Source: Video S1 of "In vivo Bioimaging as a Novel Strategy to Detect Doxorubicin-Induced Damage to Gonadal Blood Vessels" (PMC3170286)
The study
The authors use ultrasound and fibred confocal fluorescence microscopy in living, anaesthetised adult ICR mice to test whether doxorubicin, compared with paclitaxel or saline, acutely affects ovarian, testicular and femoral vessels and blood flow.

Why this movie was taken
It is a representative recording of a small vessel (defined as under 15 µm in diameter) in a mouse given doxorubicin (8 mg/kg) into the tail vein. FITC-dextran (2,000,000 Da), injected intravenously, makes the blood plasma fluorescent, so bright signal shows vessel content, not the wall itself. Single greyscale panel, round field of the fibre probe, 488 nm excitation, displayed live at 12 frames/s. The caption does not say whether this vessel is ovarian or femoral. Recording is said to start at injection; the printed clock, read as minutes, seconds and hundredths, runs from about 35 s to 2 min 43 s, and whether its zero is the injection is not stated. Scale bar 20 µm.

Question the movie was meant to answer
Does the appearance of a small vessel, or of its fluorescent signal, change after doxorubicin, and if so how, when and where?

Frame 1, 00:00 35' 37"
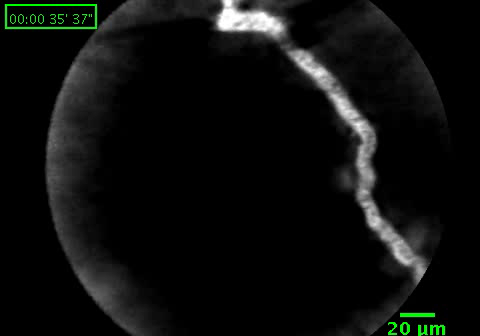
This is a living microvessel: an endothelial tube, in vessels this size usually wrapped by pericytes or sparse smooth muscle, carrying plasma and blood cells. The 2,000,000 Da FITC-dextran is too large to cross intact endothelium readily, so its signal marks the plasma-filled lumen while the wall stays unseen. Red cells exclude dextran, which probably accounts for the fine mottling within the column. Normally, upstream pressure drives flow, and contractile mural cells adjust resistance by changing lumen diameter. The experiment asks whether doxorubicin acutely disturbs this: the lumen could narrow, flow could stall, the wall could leak or break, or the plasma signal could fade.

At about 35 s the vessel is open and filled, with a nearly continuous dextran column roughly 10 µm wide and sharp edges against dark tissue, so there is no obvious widespread leak. A brighter, wider segment joins the long limb through a short, dimmer neck. That neck may be a mural-cell constriction, a passing blood cell or a dip out of the focal plane. Faint patches beside the limb could be out-of-focus vessels or a little escaped dextran. Because drug may already be circulating, this is not a proven pre-drug baseline, and a still frame cannot show flow or its direction.

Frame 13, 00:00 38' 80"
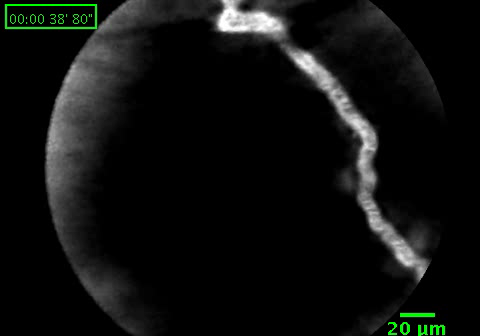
The vessel remains open and perfused-looking over these three and a half seconds: the lumen keeps its width and course, and the plasma column is neither dimming nor breaking up, so there is no visible constriction, stasis or rupture yet. The printed clock skips about 2 s near the start, so anything brief there would be missed. The fine dark bands within the column rearrange from moment to moment, as expected if red cells are still passing through and displacing labelled plasma. I cannot follow any one band, however, so flow is likely but its speed and direction are unknown.

The dim neck stays in the same place throughout, which makes a freely passing blood cell unlikely; a fixed narrowing, a lodged cell or a dip out of focus remain possible.

The diffuse haze in tissue far from the vessel roughly doubles in brightness, from a dim start. With no halo spreading from this wall, it does not look like leakage from this vessel. More probably, out-of-focus vessels are contributing more plasma signal, or the tissue has shifted against the probe.

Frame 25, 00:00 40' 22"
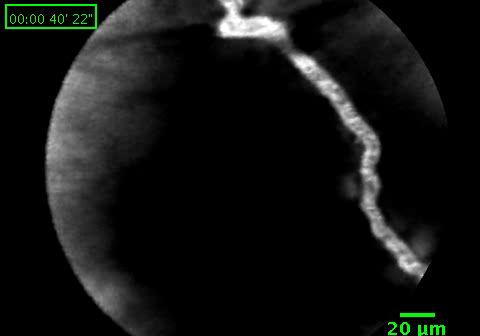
The vessel stays open, with its width and course essentially unchanged, and the blood inside it gives no clear sign of slowing. The dark gaps in the plasma column keep rearranging and stay about 2–3 µm across along the limb throughout, although some look more rounded and separate by about 40 s. A line-scanning probe can smear fast cells into bands and resolve slow ones as discrete shapes, but a steady gap size gives no support for red cells slowing here. A slightly sharper focal plane or a passing change in cell packing explains the rounder gaps as well, and no cell can be followed well enough to give a speed.

The vessel, with its side patches, shifts together by a few micrometres, most likely from breathing or other tissue movement rather than contraction of its wall. The neck persists without closing. The distant haze brightens further, still without a halo around this vessel, so leakage from it remains unsupported.

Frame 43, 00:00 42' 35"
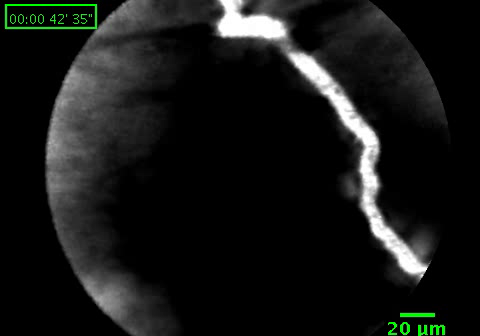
A pulse of more strongly fluorescent plasma has probably reached this vessel. Until about 41.6 s the column keeps its earlier brightness, with its cell-sized gaps still rearranging. Within roughly 0.7 s the wide segment and the whole limb then brighten sharply, hiding most of the gaps, partly through detector saturation. The surrounding haze and side patches barely change at first, so a general gain increase is unlikely. The likeliest source is a freshly injected bolus of FITC-dextran. Doxorubicin also fluoresces under 488 nm light, but free drug at half this dose gave no detectable signal in rat tumours with a similar fibre probe (PMC6431439), so it is a weaker candidate. Plasma carrying fewer red cells could contribute.

All parts of the limb reach half of their rise between about 41.8 and 42.2 s with no order along the vessel, so no front gives the flow direction. Such rapid filling of about 150 µm implies brisk perfusion. Lumen width is essentially unchanged apart from glare, the neck stays open but dimmer, and no dextran halo forms. The side patches' delay weakens the idea that they are vessels on the same supply.

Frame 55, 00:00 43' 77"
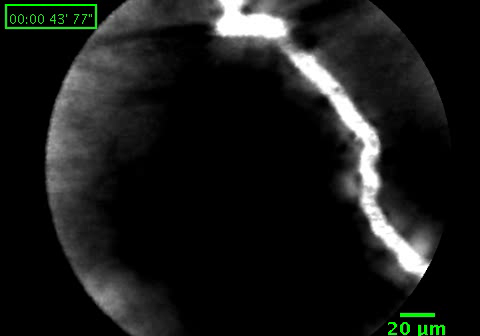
The vessel stays filled with bright plasma, so the pulse has not washed out, and a faint haze now builds in the tissue beside it. The haze rises gradually over about 1.4 s under the wide segment, along both sides of the limb and around the side patches, while the distant haze does not rise with it. Those patches do brighten, only later than the lumen, so I withdraw my argument that they are not connected vessels; slower-filling, out-of-focus branches now fit well.

Early leakage is also possible. Intact endothelium should hold back 2,000,000 Da dextran, whereas small dye fragments, or perhaps doxorubicin if it is bright enough to detect, could begin to escape this quickly. Out-of-focus glare from the lumen would look similar, but should have appeared as soon as the lumen brightened.

Blood cells still pass: a dim stretch at the bend refills within about a quarter second, and bands reappear farther along. A small dark spot recurring in the upper limb may be an adherent cell. I see no constriction.

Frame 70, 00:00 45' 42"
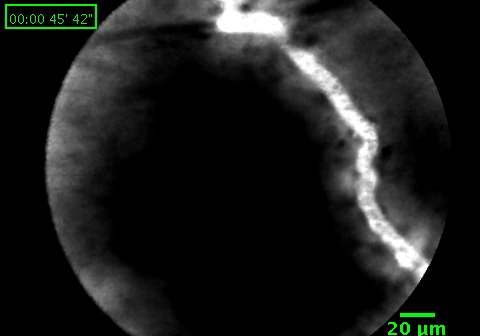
The signal in the tissue around the vessel keeps rising while the plasma pulse in the lumen passes its peak. The limb loses some of its saturation and cell-sized dark gaps reappear along it, as expected when the bolus mixes with the rest of the blood and red cells show again. Over the same 1.6 s the haze beside the wide segment and both sides of the limb brightens and spreads, to roughly 20 µm in places. These opposite trends make lumen glare or a general gain change poor explanations.

Small dark spots that stay beside the bend are increasingly outlined by the haze, perhaps unlabelled perivascular cells surrounded by fluorescent fluid. Early leakage is therefore more plausible, of small dye fragments or, if the endothelial barrier has opened, of dextran. Doxorubicin fits less well: where a fibre probe did see it outside vessels it lit up cell nuclei over minutes (PMC6431439), whereas these spots stay dark. Late-filling, out-of-focus capillaries remain possible. The haze has no single point source, which argues against rupture.

Lumen width is essentially unchanged, and the rearranging gaps suggest continued flow. The neck remains dim.

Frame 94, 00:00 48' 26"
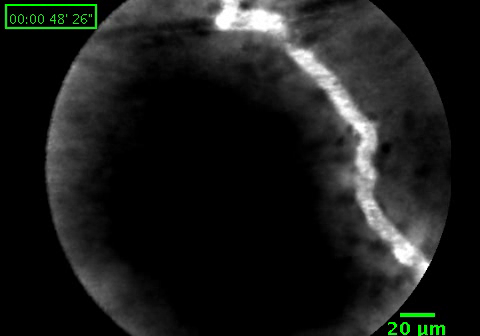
The plasma pulse is washing out of the vessel while the fluorescence beside it becomes fainter at its brightest points but more widespread. Over nearly 3 s the limb dims gradually and red-cell gaps show along much of it. The wide segment loses its saturation last, showing mottling again. Constantly rearranging fine bands fit continued flow. Lumen width does not change clearly, and the neck fills in a little.

The patches beside the bend and near the far end now fade after the lumen, much as they filled after it, which strengthens the case for slower, out-of-focus branches. The tissue on both sides of the limb, however, fills more evenly, reaching roughly 30 µm from the wall on one side and leaving small, fixed dark spots that are probably unlabelled cells. A small dye could diffuse that far in seconds, but 2,000,000 Da dextran should not, so I would not infer an opened barrier. Doxorubicin seems a poor candidate, because it should bind and light cells rather than leave them dark. Deeper capillaries filling late could look the same. The distant haze fades by about a third, arguing against a gain increase.

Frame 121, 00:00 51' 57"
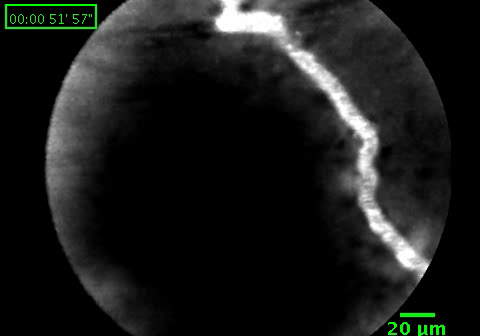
The vessel stays perfused and its limb holds its roughly 10 µm width, while the tissue signal beside it stops spreading and fades by about a quarter to a third. Escaped 2,000,000 Da dextran should linger or accumulate, so this early fading argues further against a lasting barrier failure. It fits better with deeper capillaries emptying after the bolus, or with a small dye fragment diffusing away. As the haze thins, a bright speck stands out a few micrometres beside the neck. It may be a small branch, a cell holding dye or a focal pocket of dye.

The wide segment saturates again within about a second, and the neck gradually fills until it almost joins the limb. A permanently lodged cell or fixed constriction is therefore less likely. The neck probably dips in and out of focus, though a mural cell relaxing there is possible. Cell-sized gaps and fine cross-bands keep rearranging along the limb, suggesting flow continues.

The distant haze dims, then brightens sharply in the last second without matching change beside the vessel, as the whole bed begins to slide back by a few micrometres. Tissue shifting against the probe therefore explains it better than leakage.

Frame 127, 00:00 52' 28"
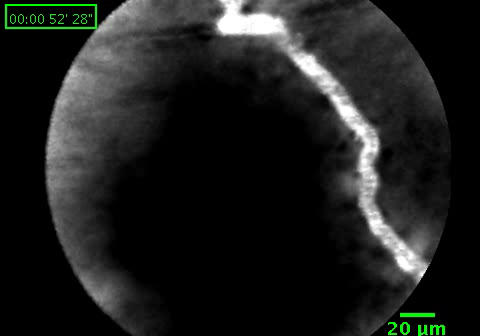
The vessel itself does not visibly change over this 0.7 s. The limb keeps its width, and the fine gaps in its plasma column rearrange between frames, as expected if red cells are still passing. The wide segment remains nearly saturated and the neck stays open, so there is still no sign of constriction or stasis.

The change is in tissue far from this vessel, where the distant haze continues the rise noted earlier and its inner border advances roughly 20 µm. Diffusing 2,000,000 Da dextran would need far longer to cover that distance, and the haze moves in from the side opposite the limb, with no matching rise along the limb's wall. Streaks within it, possibly fibres or folds, also become easier to see. Tissue rising toward the probe's focal plane, probably with breathing, therefore fits best, and the shift of the vessel by a few micrometres supports movement. Deeper vessels refilling with bright plasma could add to it, but I see no leak from this vessel.

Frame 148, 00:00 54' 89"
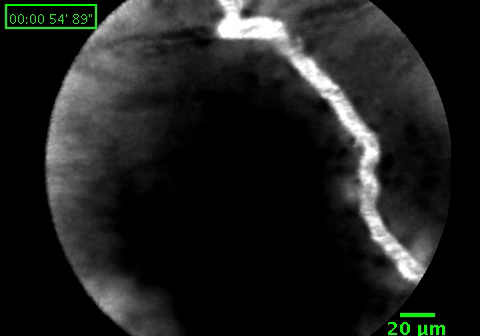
The vessel remains open and apparently perfused, with no constriction or fading of its plasma signal over these 2.6 s. The limb keeps its width and brightness. A dark gap crosses the lumen of the upper limb at about 54.4 s, roughly midway between neck and bend, and is gone half a second later. It is probably a cluster of red cells or a leukocyte passing through, so a stalled column is unlikely, though one gap cannot give speed or direction. The gap crosses where a small dark notch marks the vessel's edge in many frames, so something fixed to the wall there may be slowing cells.

The small dark spots beside the bend stay in place outside the lumen, as expected of unlabelled perivascular cells. The haze near the wall fades and the side patches do not build up, which does not suggest continuing leakage. The distant haze creeps a little farther inward while the vessel and its surroundings slide together throughout the interval, by about 3 µm at the wide segment and 5–6 µm at the bend, which again favours tissue movement.

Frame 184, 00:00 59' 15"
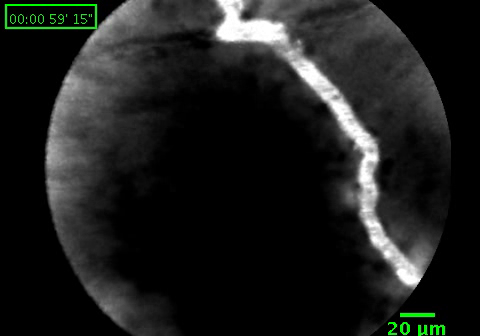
The vessel shows no clear response over these 4.3 s. The limb keeps its roughly 10 µm lumen, including through the bend, and its plasma column neither dims progressively nor breaks up. The wall's mural cells are therefore probably not tightening measurably here, although a change of a micrometre or so would be hard to detect. Fine dark bands and cell-sized gaps still rearrange along the limb, as expected if red cells are moving through. The wide segment loses some of its internal mottling and stays near saturation, so its plasma content is not falling, but saturation could hide small changes.

The side patches and the haze beside the limb hold roughly steady, and the small dark spots outside the bend remain in place. Continued escape of dextran should have built up there, so ongoing leakage is still unsupported. The distant haze recedes slightly while the vessel shifts by only 1–2 µm. That partial reversal fits tissue settling against the probe better than dye accumulating outside vessels.

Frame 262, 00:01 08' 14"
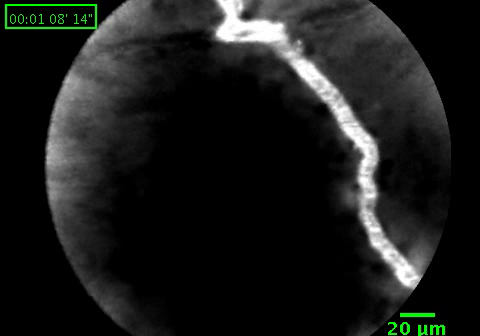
The vessel stays open and well filled with labelled plasma over these 9 s. In the wide segment a dimmer core shows between bright margins at about 61.5, 66, 67 and 68 s, each time gone again within half a second. Red cells are known to travel near the axis of small vessels, leaving a plasma-rich layer at the wall, so each core is probably a burst of red cells passing along the middle of the lumen. These are brief passages rather than a fall in plasma signal, since the segment returns to near saturation between them.

The limb's brightness is steady and its gaps keep rearranging, so flow probably continues. Lumen width varies no more than its blurred edges do, giving no convincing constriction. The patch beside the bend fades by about a fifth and the nearby haze by a little, while the lumen stays bright, so plasma dye is not visibly accumulating outside the wall. Dye already outside the lumen clearing or bleaching, or deeper branches leaving focus, would explain this better than continuing leakage, and neither is specific to doxorubicin.

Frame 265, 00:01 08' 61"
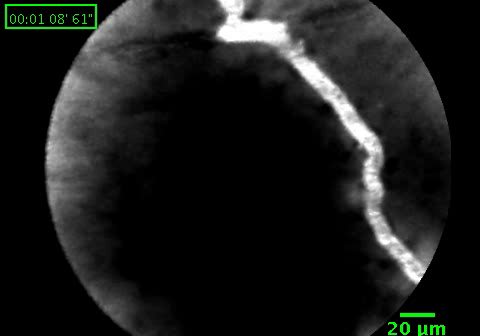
The vessel stays open and apparently perfused over this half second, and the whole perivascular bed moves with it. Between 68.4 and 68.6 s the limb shifts sideways by about 3–4 µm near and below the bend, and the small dark spots beside it move along, while the wide segment barely moves. This is larger than the roughly 1 µm to-and-fro sway around it. A vessel carried with its neighbours is probably being displaced by tissue motion, such as a deeper breath, rather than by contraction of its own wall, and the limb's lumen keeps its width.

The dim core in the wide segment is still present at 68.4 s but gone at 68.6 s, leaving that lumen saturated again, so a passing group of red cells or a focus change with the movement fits. Cell-sized gaps still rearrange along the limb, so flow probably continues, and no new haze suggests leakage.

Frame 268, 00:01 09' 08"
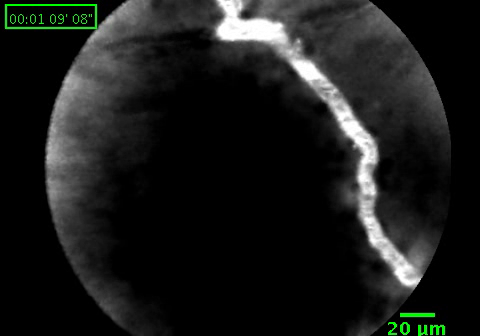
The vessel stays open and filled, and its limb springs back to where it was before the sideways excursion at 68.6 s. The limb returns 3–4 µm near and below the bend within the first quarter second and then holds still. The side patches and the small dark perivascular spots travel back with it, while the wide segment hardly moves. Mural-cell contraction should narrow the lumen rather than carry its neighbours out and back in half a second, and the limb keeps its width, so one larger breath or a brief nudge of the tissue fits best.

Dark bands become clearer in the upper limb and rearrange near the bend, and the wide segment loses a little of its uniform saturation. Passing red cells explain this well, though a small focus change could contribute, and no band can be followed to give a speed. The far end again looks rounded just inside the field; this is more likely a turn or dip out of focus than a blockage. No new haze suggests leakage.

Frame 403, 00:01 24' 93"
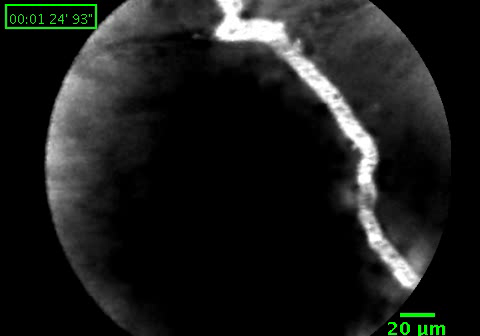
The vessel stays open and its plasma signal does not fall over these 16 s, so there is still no visible constriction or loss of filling. The limb keeps its roughly 10 µm lumen, and the wide segment is still nearly saturated at 85 s, although saturation could hide a small decline.

What varies is the blood inside. Short bright stretches appear and disappear in the upper limb and below the bend, probably plasma-rich gaps between groups of red cells, which would suggest continued flow. At 85 s a stretch about 14 µm long beside the side patch is clearly dimmer, with brighter plasma on either side. Its outer edges stay apart, so a cluster of red cells or a leukocyte fits better than wall tightening. This stretch has often been slightly dim, however, so a local dip in focus may contribute, and whether the gap passes through or lodges is not yet known.

The side patches and nearby haze do not build up, so continuing leakage remains unsupported.

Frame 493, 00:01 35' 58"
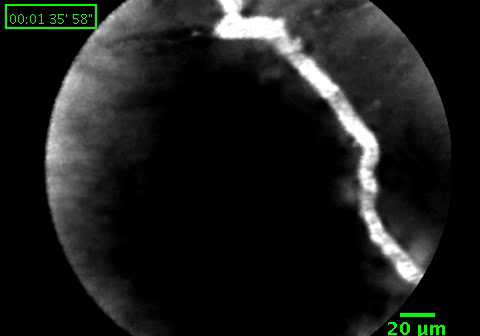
The vessel stays open and its plasma column begins to brighten a second time, more slowly than the bolus at 42 s. From about 85 s to the end of the interval the nearly saturated share of the limb rises from a quarter to almost half, and red-cell gaps become fewer. By about 94 s the lumen through the bend is almost uniformly bright. At 95.6 s a saturated stretch nearly 30 µm long ends abruptly against a greyer one in the upper limb, beside the fixed dark notch, as a plasma-rich gap ahead of or behind a train of red cells would look. Fewer red cells in this branch, or more dye, would brighten the column. The bed also starts to drift by 1–2 µm and the neck fills in over the same seconds, so better focus may account for part of it. No boundary can be followed, so I cannot claim a change in flow speed.

The dim stretch beside the side patch partly refills by 86.6 s but stays somewhat dim in the same place thereafter, so a fixed dip out of focus now explains most of it. The lower limb is not narrower, and nearby haze does not build up, giving no sign of constriction or leakage.

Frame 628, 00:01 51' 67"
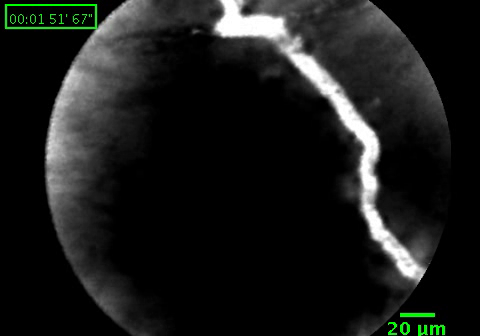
The vessel stays open, and the second brightening of its plasma column completes and holds. By 98 s the greyer stretch of the upper limb has filled, and well over half of the limb is now nearly saturated, against about a fifth at 80 s. Small gaps still come and go, becoming more obvious below the bend at about 106–109 s and sparser through the bend by 112 s. Fewer red cells in the column would produce this, and their continuing turnover makes a stagnant column unlikely, though speed and direction remain unknown. More dye or a better-centred focal plane could contribute, because the bed keeps drifting slowly.

The stretch beside the side patch fills almost completely at times, then dims again, so passing cells must contribute as well as any fixed dip in focus.

The side patch fades by more than a quarter and the haze beside the limb also falls while the lumen is brighter, the opposite of what continuing dextran leakage should produce. As that haze fades, the limb's blurred outline looks slightly slimmer below the bend, but the lumen itself measures the same, so mural-cell constriction is unsupported.

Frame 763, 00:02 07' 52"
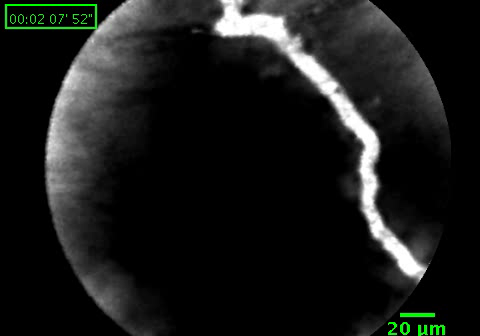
The vessel stays open and filled over these 16 s, with no lasting response in its wall or plasma signal. What fluctuates is its red-cell content: fine cross-bands and gaps spread through much of the limb by about 119 s, then bright plasma refills the bend by 122 s and most of the lower limb by 127 s. A stagnant column should not change its pattern this way, so flow probably continues, although its speed and direction cannot be read.

The lower limb is no narrower while heavily banded than when bright, and its lumen stays close to 9 µm, so there is no sign of mural-cell constriction.

At the end the wide segment and the vessel joining it lose some saturation and show mottling, while the neck fills in. Passing red cells or a small focus shift could explain this; one late change is not yet a decline. The side patch beside the bend fades further and nearby haze falls, so leakage remains unsupported.

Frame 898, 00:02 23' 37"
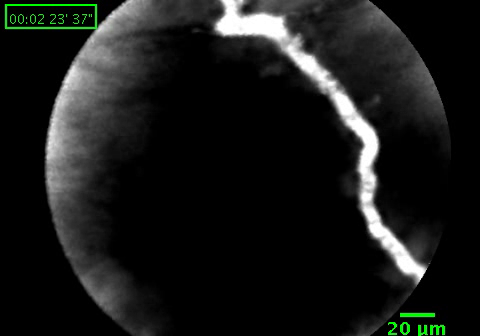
The vessel stays open and filled, but the inner outline of its upper limb starts to become irregular. From about 129 s dark indentations appear along one margin, on the same side as the side patch, between the bend and the neck. They persist from frame to frame and creep toward the wide segment at about 2 µm/s, while the opposite margin and the same margin before 122 s show no such pattern. By 140–143 s they reach the stretch just below the neck, where the lumen locally loses up to about 1 µm. Unlabelled material moving so slowly along the wall is probably rolling leukocytes, platelet clusters or a stalled layer of red cells. Leukocytes roll at about 5–7 µm/s even on inflamed mouse mesenteric veins (PMC3919751), so this is slow. Mural-cell tightening should not travel along one side.

In mid-stream, gaps fill the bend and lower limb at 130 s, plasma fills them by 136 s and mottling returns by 143 s, so flow probably continues. The dark notch 3–4 µm across on the opposite margin has marked the same site since the first frames, so it is not a new response. The wide segment is saturated again by 130 s, and nearby tissue signal keeps falling.

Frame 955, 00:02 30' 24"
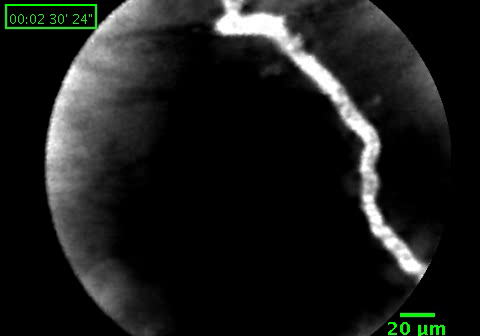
The ragged margin of the upper limb deepens and then suddenly clears, as if material held on the wall lets go. At 145–146.6 s dark indentations line one side of the stretch below the neck and its lumen averages about 0.6 µm less than before. Within a quarter second, at 146.8 s, that margin is straight and the width is back to about 10 µm. In that same frame the wide segment fills with dark mottling, more than at any other time after the bolus, and by 147.3 s it is saturated again. Released leukocytes, platelet clusters or packed red cells carried into the wide segment would link the two events and suggest flow from the limb toward it. A surge of red cells arriving by chance at that moment is the alternative, and this happens only once. Wall tightening would not relax so abruptly on one side.

Elsewhere, cell-sized gaps appear in the lower limb from 145.7 s and the bend and the stretch beside the side patch are greyer by 150 s, with outer edges unchanged, so more red cells are passing. Slower flow is possible, but no gap can be followed. Haze beside the limb does not build up; only the distant haze creeps inward, again favouring tissue movement over leakage.

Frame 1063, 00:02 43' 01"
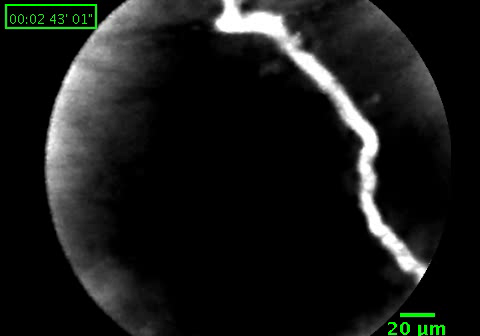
The vessel stays open and refills with bright plasma, while the irregular margin of the upper limb returns. Gaps still crowd the lower limb at about 152–154 s, but from 159 s the bend and the stretch beside the side patch are nearly saturated, crossed only by a few thin dark bands, while fine gaps persist toward the far end. This turnover argues against a stagnant column and a fading plasma signal, although flow speed remains unknown.

From about 153 s dark indentations line the same side of the upper limb as before. By 158–161 s they occupy the stretch below the neck, where the lumen is about 0.5 µm narrower on average and scalloped on one side; part remains at the end. Renewed adhesion of leukocytes or platelets, or slow red cells packed against the wall, fits a one-sided, recurring change better than mural-cell tightening, though endothelial swelling or focus could add to it. The bend and lower limb have not narrowed: their outlines look slimmer because the surrounding haze has faded. I see no closure, rupture or sustained dextran leak. The irregular margin is a real late change, but this vessel alone cannot attribute it to doxorubicin.

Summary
This vessel is an endothelial tube whose lumen carries dextran-labelled plasma between unlabelled red cells. Upstream pressure should drive flow, and unseen mural cells could adjust the lumen's width. At 35 s the lumen is open and roughly 9–10 µm wide. At about 42 s its plasma brightens within 0.7 s, probably as a fluorescent bolus arrives, which implies brisk perfusion. Nearby tissue and side patches brighten at 43–48 s, then fade through the rest of the movie. Late-filling deeper capillaries, or a small diffusing dye, fit this better than lasting escape of 2,000,000 Da dextran. Cell-sized spots stay dark, which argues against doxorubicin, known to light up nuclei (PMC6431439).

Between about 85 and 98 s the limb brightens again and stays bright, probably with fewer red cells in the column or better focus. Gaps and bright stretches keep alternating, so flow probably continues. From about 129 s one margin of the upper limb becomes ragged: dark indentations creep along it toward the wide segment at about 2 µm/s. They clear within a quarter second at 146.8 s, just as the wide segment fills briefly with dark cells, and return from 153 s. Sideways shifts that carry the limb and its neighbours together are probably tissue motion.

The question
The movie answers this partly. The plasma signal rises at 42 s and again by 98 s, and does not fall by 163 s; this probably reports dye and red-cell content, not a reaction of the wall. The vessel's appearance changes late and locally: one margin of the upper limb, between neck and bend, turns irregular at about 129–147 s and again from 153 s, narrowing that stretch by about 0.5 µm on average. The bend and lower limb keep their width; their slimmer look comes from fading haze. I see no closure, rupture or sustained diffuse leak. Related work reports irregular walls and gradually fading small-vessel signal about 3 minutes after doxorubicin, and proposes unstable platelet aggregates on the wall (PMC3779248); the ragged margin fits that, but no fading is seen before this recording ends. In the study's other recording one small vessel fades between about 3 min 15 s and 4 min while its neighbours stay bright. Without a certain pre-drug baseline or a saline vessel, I cannot attribute the change to doxorubicin.

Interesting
1. Unlabelled material seems to creep along, leave and return to one margin of the upper limb. It could be slowly rolling leukocytes, platelet clusters or stalled red cells; release into the wide segment would mean flow runs from the limb toward it. Confidence is high that the margin changes, moderate for something on the wall, and low for its identity and for flow direction. Platelet and leukocyte labels with faster line scans, compared with saline, would test it.

2. Small patches flanking the upper limb are absent at 35 s, stand out from about 53 s and persist to the end, as does a speck beside the neck from about 48 s, while the broader haze fades. They could be focal dye escape, perivascular cells taking up dye, or capillaries coming into focus. Confidence is low. Depth stacks with spectrally distinct dextran and doxorubicin, plus a macrophage marker, would separate these.

3. The patch beside the bend doubles after the bolus, then falls by 163 s to about a third of its 35 s level although the main lumen is brighter. Neighbouring branches may have lost perfusion or moved out of focus, or stationary dye may have bleached. The fading is clear but its cause is uncertain. Depth stacks with a wall label and tracked red cells would show whether branches still carry blood.

